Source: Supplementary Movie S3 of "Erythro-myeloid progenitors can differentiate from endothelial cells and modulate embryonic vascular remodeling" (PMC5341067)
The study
The authors use lineage labelling, embryo culture and live confocal imaging of mouse embryos to ask where yolk sac EMPs come from, how they relate to the endothelium and blood flow, and whether they affect vessel remodelling.

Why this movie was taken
It is one of the time-lapses made to look at the behaviour of early myeloid cells in living embryonic vasculature. Csf1r-MeriCreMer; Rosa26-tdTomato embryos were pulsed with tamoxifen at E7.75, so Csf1r-expressing cells and their progeny carry tdTomato (red, labelled Csf1r::Cre). They were harvested at E9.0 and injected with Alexa Fluor 488 acetylated LDL (green, labelled AcLDL injected) to mark endothelial cells. Single panel, laser scanning confocal, one image every 6 min; no clock is printed. A white arrowhead marks the cell the authors follow, starting at a red cell at upper left. Scale bar 25 µm. No drug or flow manipulation is described for this movie.

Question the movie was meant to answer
How does a Csf1r-lineage cell behave over time relative to the embryonic vessels, and does its position change?

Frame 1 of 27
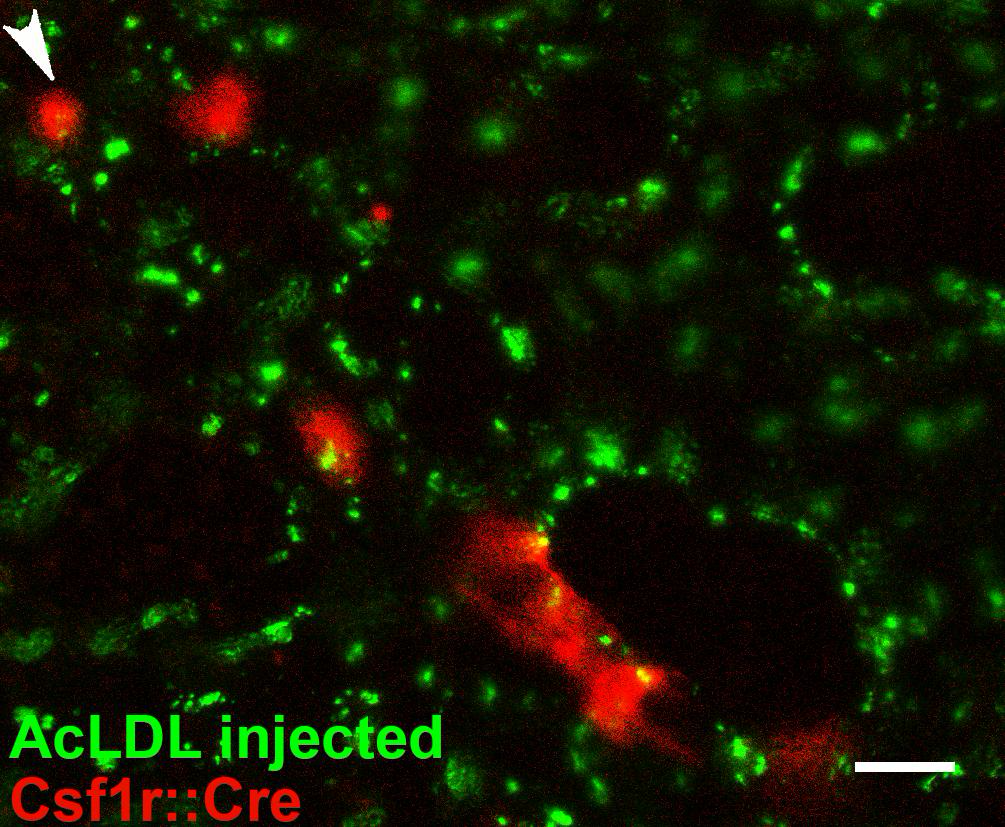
This is the young vasculature of an E9.0 mouse embryo, where endothelial cells line channels that are still remodelling and the first myeloid cells are spreading. Csf1r encodes the receptor through which CSF1 supports macrophage-lineage cells. The E7.75 tamoxifen pulse makes tdTomato a permanent record of early Csf1r expression, so it reports ancestry rather than present identity. Endothelial cells take up AcLDL through scavenger receptors and store it in endosomes and lysosomes, which is why they appear as chains of puncta rather than continuous outlines. Macrophages can take it up too, so double labelling alone does not prove endothelial fate.

The lineage already shows two forms. The arrowhead cell is compact and round, about 13 µm across, and lies near AcLDL-marked endothelium, as does a larger rounded neighbour; this shape would suit a progenitor or early myeloid cell. An oval cell deeper in the field overlaps AcLDL, which could be internalised or lie in adjacent endothelium. In contrast, elongated labelled cells, with AcLDL puncta in or against them, line one side of a large dark space. That space could be a lumen or an avascular tissue island, since AcLDL-marked endothelium would rim either. These cells could be endothelial, or myeloid cells spread along the wall.

The movie will test whether the arrowhead cell stays put, crawls along vessels or is carried by flow. One frame cannot show movement, or whether it sits inside or outside a vessel.

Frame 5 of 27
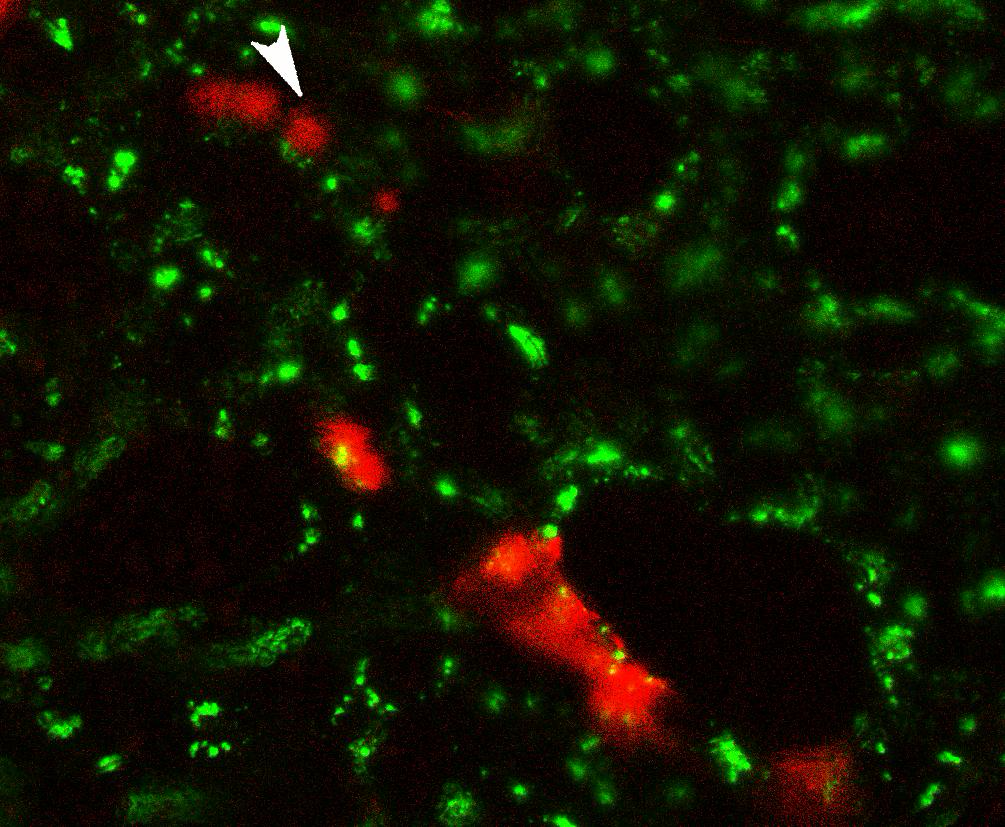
The arrowhead cell switches from staying put to moving quickly along the vascular bed. It barely shifts for about 12 minutes, then advances roughly 15 µm and, in the next 6 minutes, about 45 µm, ending just beyond its larger labelled neighbour. Surrounding AcLDL-marked endothelium shifts only a few micrometres, so tissue drift cannot explain this.

The cell stays compact and shows no long leading process, which would suit amoeboid crawling driven by actomyosin. Even the larger step averages about 7 µm/min, close to the roughly 9 µm/min at which adult patrolling monocytes crawl in some small vessels (PMC5742122). Continuous rolling fits poorly, because yolk sac pre-macrophages roll at about 25 µm per second (PMC5758709), but a brief release into flow and re-arrest could fit between images. The neighbour elongates meanwhile, so the passing cell's identity rests partly on the authors' tracking.

The oval cell overlaps AcLDL throughout, but the brightest cluster changes position within its outline, so cargo and adjacent endothelium both remain possible. The elongated cells hold their place on the wall while changing their ends slightly, consistent with firm attachment. Labelled cells therefore differ in mobility as well as shape.

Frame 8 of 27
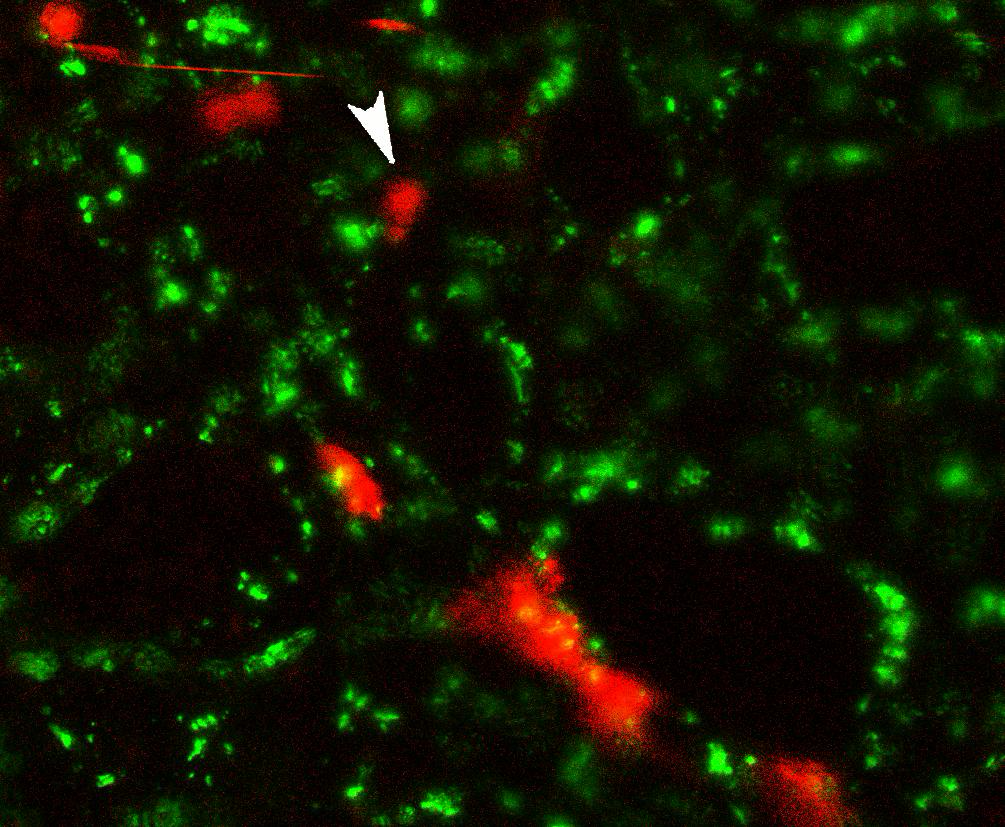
The arrowhead cell keeps moving away from its larger labelled neighbour, but in uneven steps: roughly 7 and then 3 µm after allowing for tissue drift, then about 20 µm in the third interval. Slow contact followed by a surge suits a cell gripping and releasing endothelium, by crawling or by brief detachment into flow. It overlaps AcLDL puncta midway but shows little once it moves on, so these probably belonged to the wall. It ends against a small tdTomato-positive body that lay ahead of it, perhaps a fragment or another cell's tip.

A second round labelled cell enters near the neighbour, then barely advances. From beside it, a thin labelled streak about 60 µm long runs past the neighbour in one image only, with a shorter one nearby. These are probably circulating labelled cells smeared by the line scan, suggesting active flow along this side of the neighbour; a brief cell process is less likely.

The oval cell narrows and shifts by several micrometres, while its AcLDL overlap moves from one part of its outline to another, which weakens the case for fixed internal cargo. The wall-lining cells stay attached, but their brightest label gathers along the wall; this may partly reflect a focus shift.

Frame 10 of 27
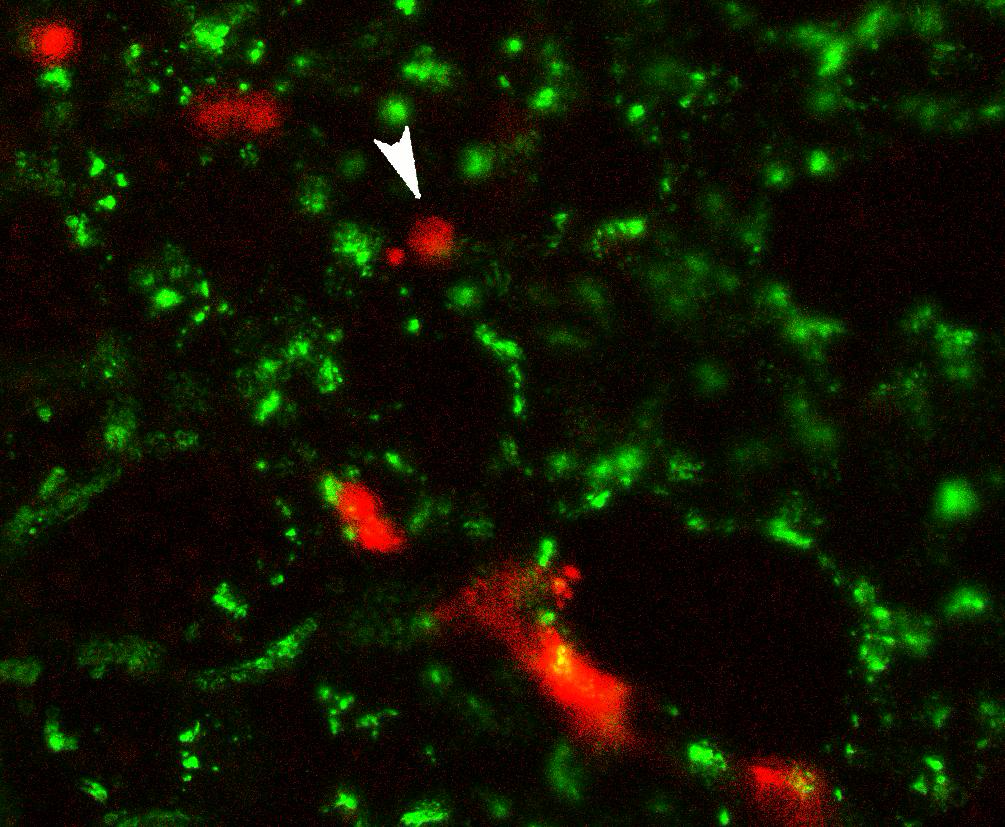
The arrowhead cell pauses, then releases again: it drifts only about 2–3 µm in the first 6 minutes, then advances about 10 µm and rounds up. The small tdTomato body stays beside the same AcLDL-marked endothelium as the cell pulls away, so it is a separate fragment or process, not the cell's leading tip. Repeated stop-and-go while compact still fits changing adhesion, by crawling or by brief detachment into flow.

The oval cell slides roughly 10 µm in the first interval while its main AcLDL cluster stays near its original position, now at the trailing edge. Much of that signal therefore probably belongs to adjacent endothelium, although a trailing tail could hold it. This cell is mobile too, not fixed to one spot.

On the wall, the labelled stretch condenses toward one end: a compact bright body forms there while the opposite region dims and small tdTomato bodies become distinct at its edge. Retraction with shedding or blebbing would give this, and a focus shift could contribute. The second round cell stays near its AcLDL contact, and no further streaks appear, as expected for cells passing only now and then.

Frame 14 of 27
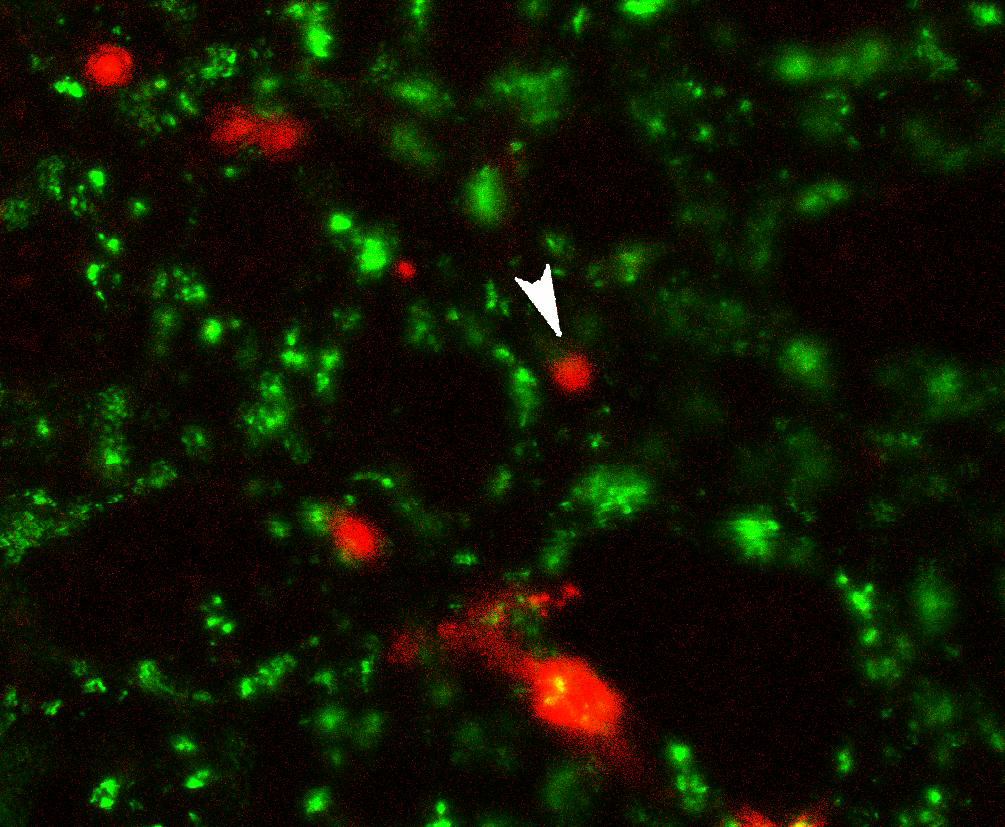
The arrowhead cell changes from stop-and-go to sustained migration. It advances in every interval and, after allowing for tissue drift, covers about 45 µm in 24 minutes, roughly 2 µm/min. It leaves the small tdTomato body behind and skirts a curved chain of AcLDL-marked endothelium, suggesting guidance by the wall, though on which side of it remains unclear. This steady pace strengthens the case for crawling. It is several times slower than adult patrolling monocytes (PMC5742122) and hundreds of times slower than published rolling of yolk sac pre-macrophages (PMC5758709).

Brief labelled streaks appear in one image; if they are circulating cells, flow continues nearby while this cell moves far more slowly. Another faint labelled cell appears in two successive images about 45 µm apart, if it is the same cell, then disappears.

The second round cell slips past its AcLDL contact by about 10 µm. The oval cell, which had slid about 7 µm further at first, shortens from about 25 to 16 µm in the last interval as its leading end disappears. It may have retracted, or it may have been two abutting cells of which one left; a focus shift could contribute. The large wall-lining cell remains on the wall with a compact body and fainter extensions.

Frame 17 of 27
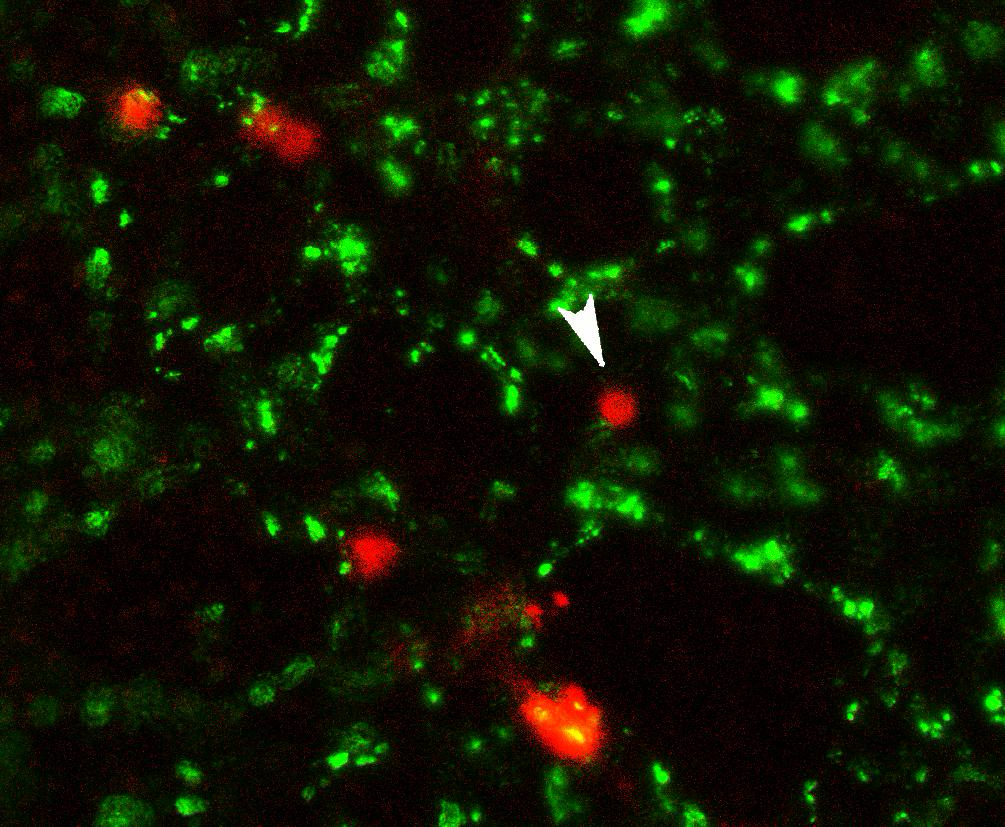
The arrowhead cell slows and becomes uneven again: it advances about 5, then 8, then 4 µm per interval after allowing for drift, averaging about 1 µm/min. The cell also moves away from the AcLDL-marked chain it had skirted, so it was not tied to that stretch of wall. Its round shape and irregular pace suit changing adhesion during slow crawling. Faint AcLDL trails behind it, probably in nearby endothelium.

Another round labelled cell appears beside endothelium in only one image. Its unsmeared outline suggests a brief arrest or slow passage, unlike the earlier streaks. The small tdTomato body vanishes, through clearance, detachment or loss of focus.

The second round cell now moves past its earlier contact by a further 10 µm, mostly in the last interval. The oval cell becomes fully round, and its lost leading end does not return. The large wall-lining cell becomes compact as its extensions dim, and in the last interval its bright body shifts about 5 µm along the wall, carrying its AcLDL puncta with it. Retraction would explain both, though focus shifts too; puncta that travel with the body favour uptake.

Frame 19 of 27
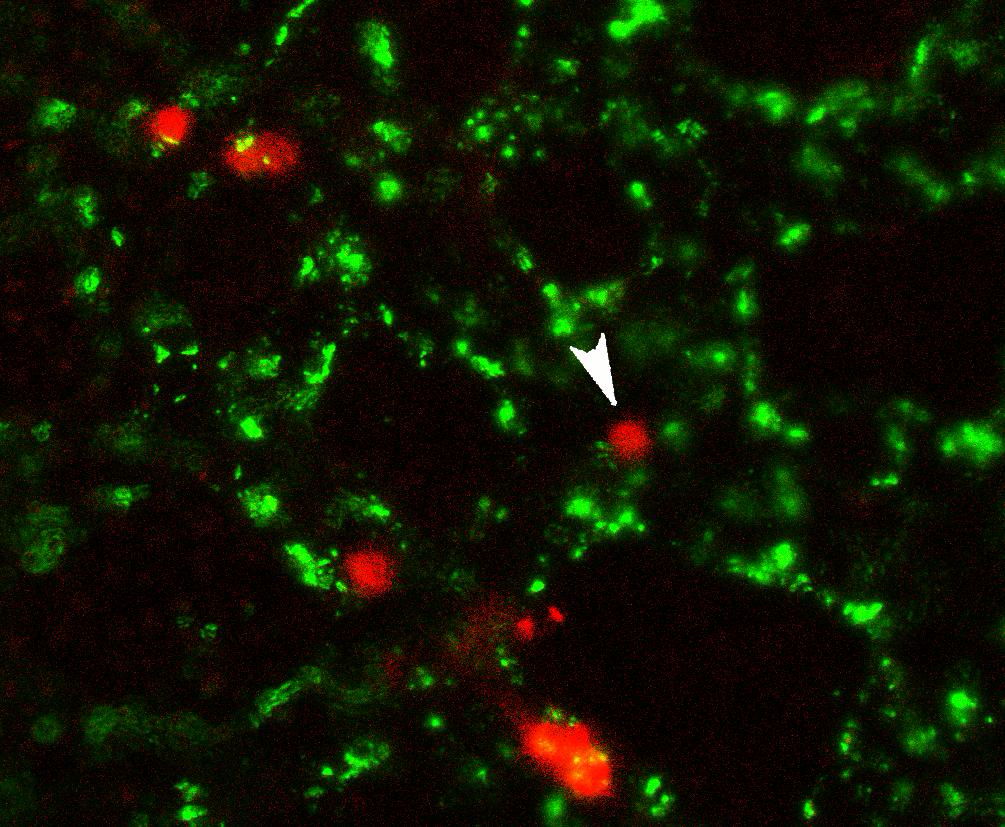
The arrowhead cell nearly pauses, then resumes slowly: after allowing for drift, it moves only about 1 µm in the first 6 minutes and about 5 µm in the next. It remains round as it passes faint AcLDL puncta and approaches another AcLDL-marked patch, which still suits intermittent adhesion to endothelium. A pace this slow points to crawling or near-arrest rather than rolling, although no protrusion is visible.

The second round cell makes a similar late advance, about 11 µm overall, toward its larger labelled neighbour, which shortens slightly from elongated to oval. Their approach could reflect a shared route rather than attraction. AcLDL overlap shifts to the round cell's opposite edge, favouring signal in endothelium it passes, although moving internal cargo could look similar.

The bright body of the large wall-lining cell slips about another 5 µm along the wall in the first interval, lengthening slightly, then moves only with the tissue. Its long earlier extension does not return, which suits retraction toward one end and renewed attachment there. The two small tdTomato bodies stay behind on the wall, probably attached fragments or process tips. The oval cell, now round, stays put with AcLDL mostly beside it.

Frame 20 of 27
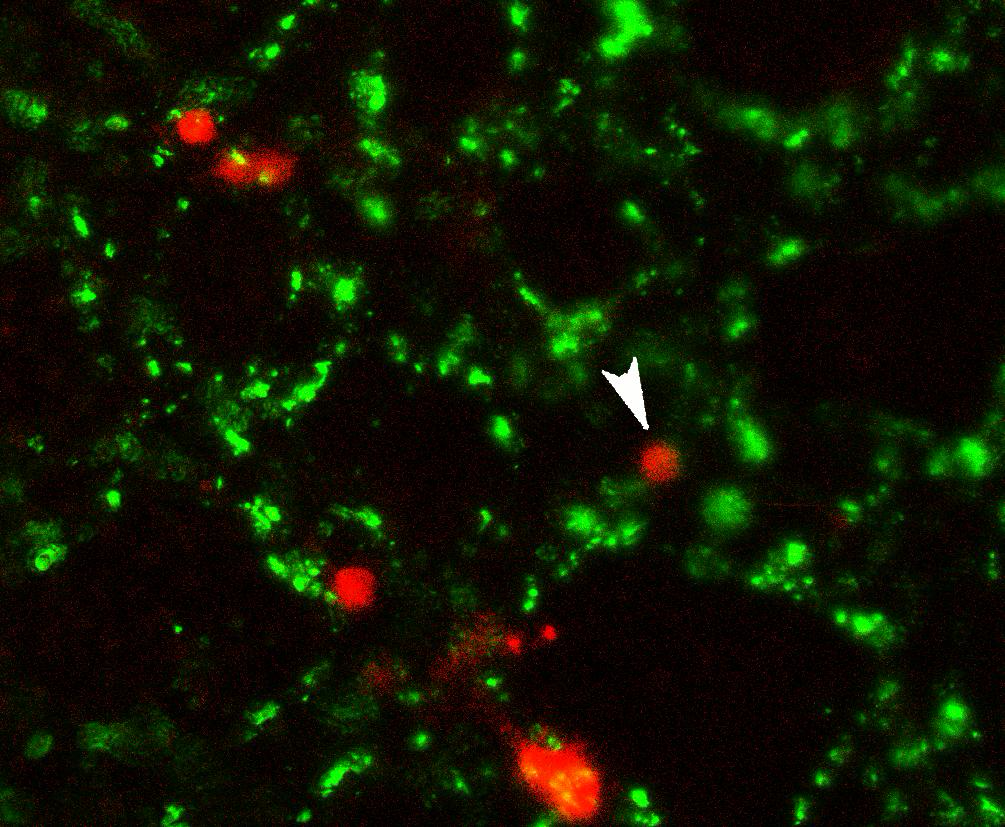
The arrowhead cell speeds up again after its near-pause, moving about 9 µm in this 6-minute interval once the shared tissue drift is removed. It is still round as it travels onto the diffuse AcLDL patch it was approaching, which now faintly overlaps it. That blurred overlap probably comes from endothelium above or below rather than cargo inside the cell. The renewed advance fits another phase of weaker adhesion, but does not separate continuous crawling from a short detachment between images.

The second round cell also covers roughly 10 µm and reaches the edge of its larger labelled neighbour, the cell the arrowhead cell passed earlier, which supports a shared route without excluding attraction. The puncta that overlapped its edge stay behind, strengthening the view that they belong to endothelium. In contrast, the neighbour's own puncta shift with it, suggesting uptake or firm attachment to the wall, and it becomes thinner and longer again.

The oval and wall-lining cells largely follow the tissue, so both are now anchored.

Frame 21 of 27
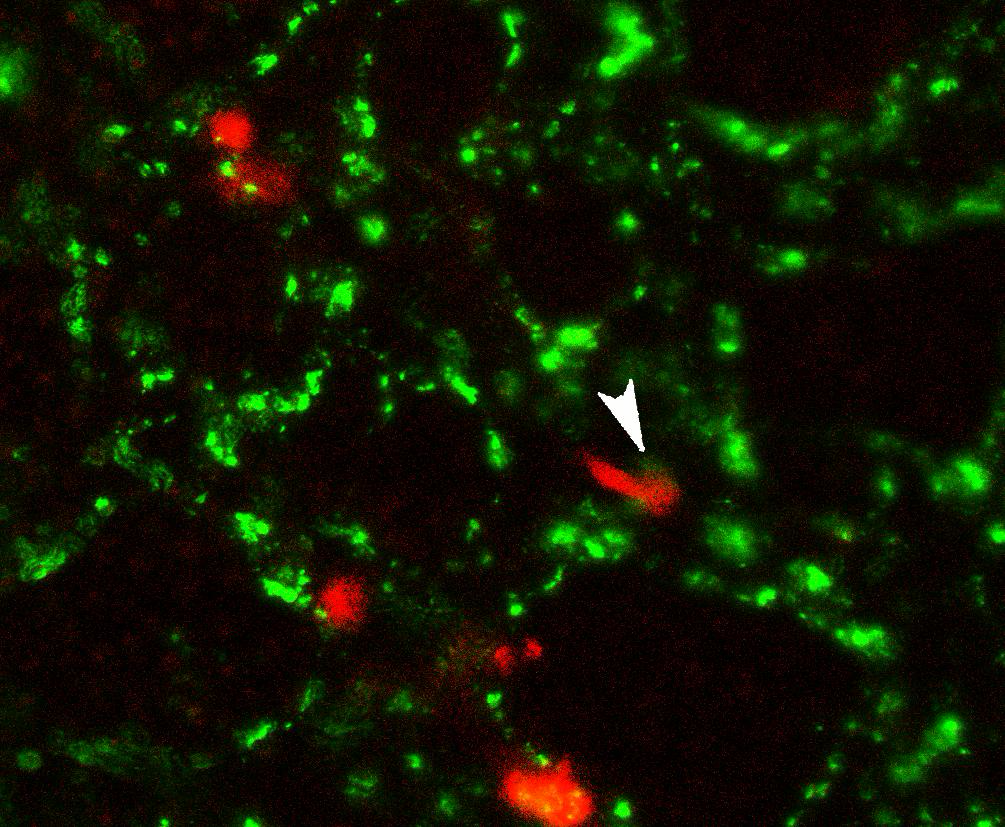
The arrowhead cell gains a thick labelled extension for the first time, making the whole about 30 µm long. The body advances only about 4 µm beyond tissue drift, so the extension, pointing back along its general route, reaches well behind where the cell sat 6 minutes earlier. It is therefore more than a tail left by this step. Two readings fit. The cell may have pushed out a protrusion or stretched while anchored to endothelium, which would need active cytoskeletal remodelling and favour crawling. Alternatively, a second labelled cell may be sliding up to it or over it. The extension is brighter and sharper than the body, which favours a separate cell or a different depth. It is about 5 µm thick and oblique, much thicker than the earlier flow streaks, so a passing cell would be deformed or moving slowly.

The second round cell advances another 10 µm or so and now slides along its larger neighbour's side rather than stopping at its edge. This is the side along which the long streak passed earlier, supporting a shared route that carries flow. The oval cell, wall-lining cell and two small tdTomato bodies follow the tissue and stay anchored.

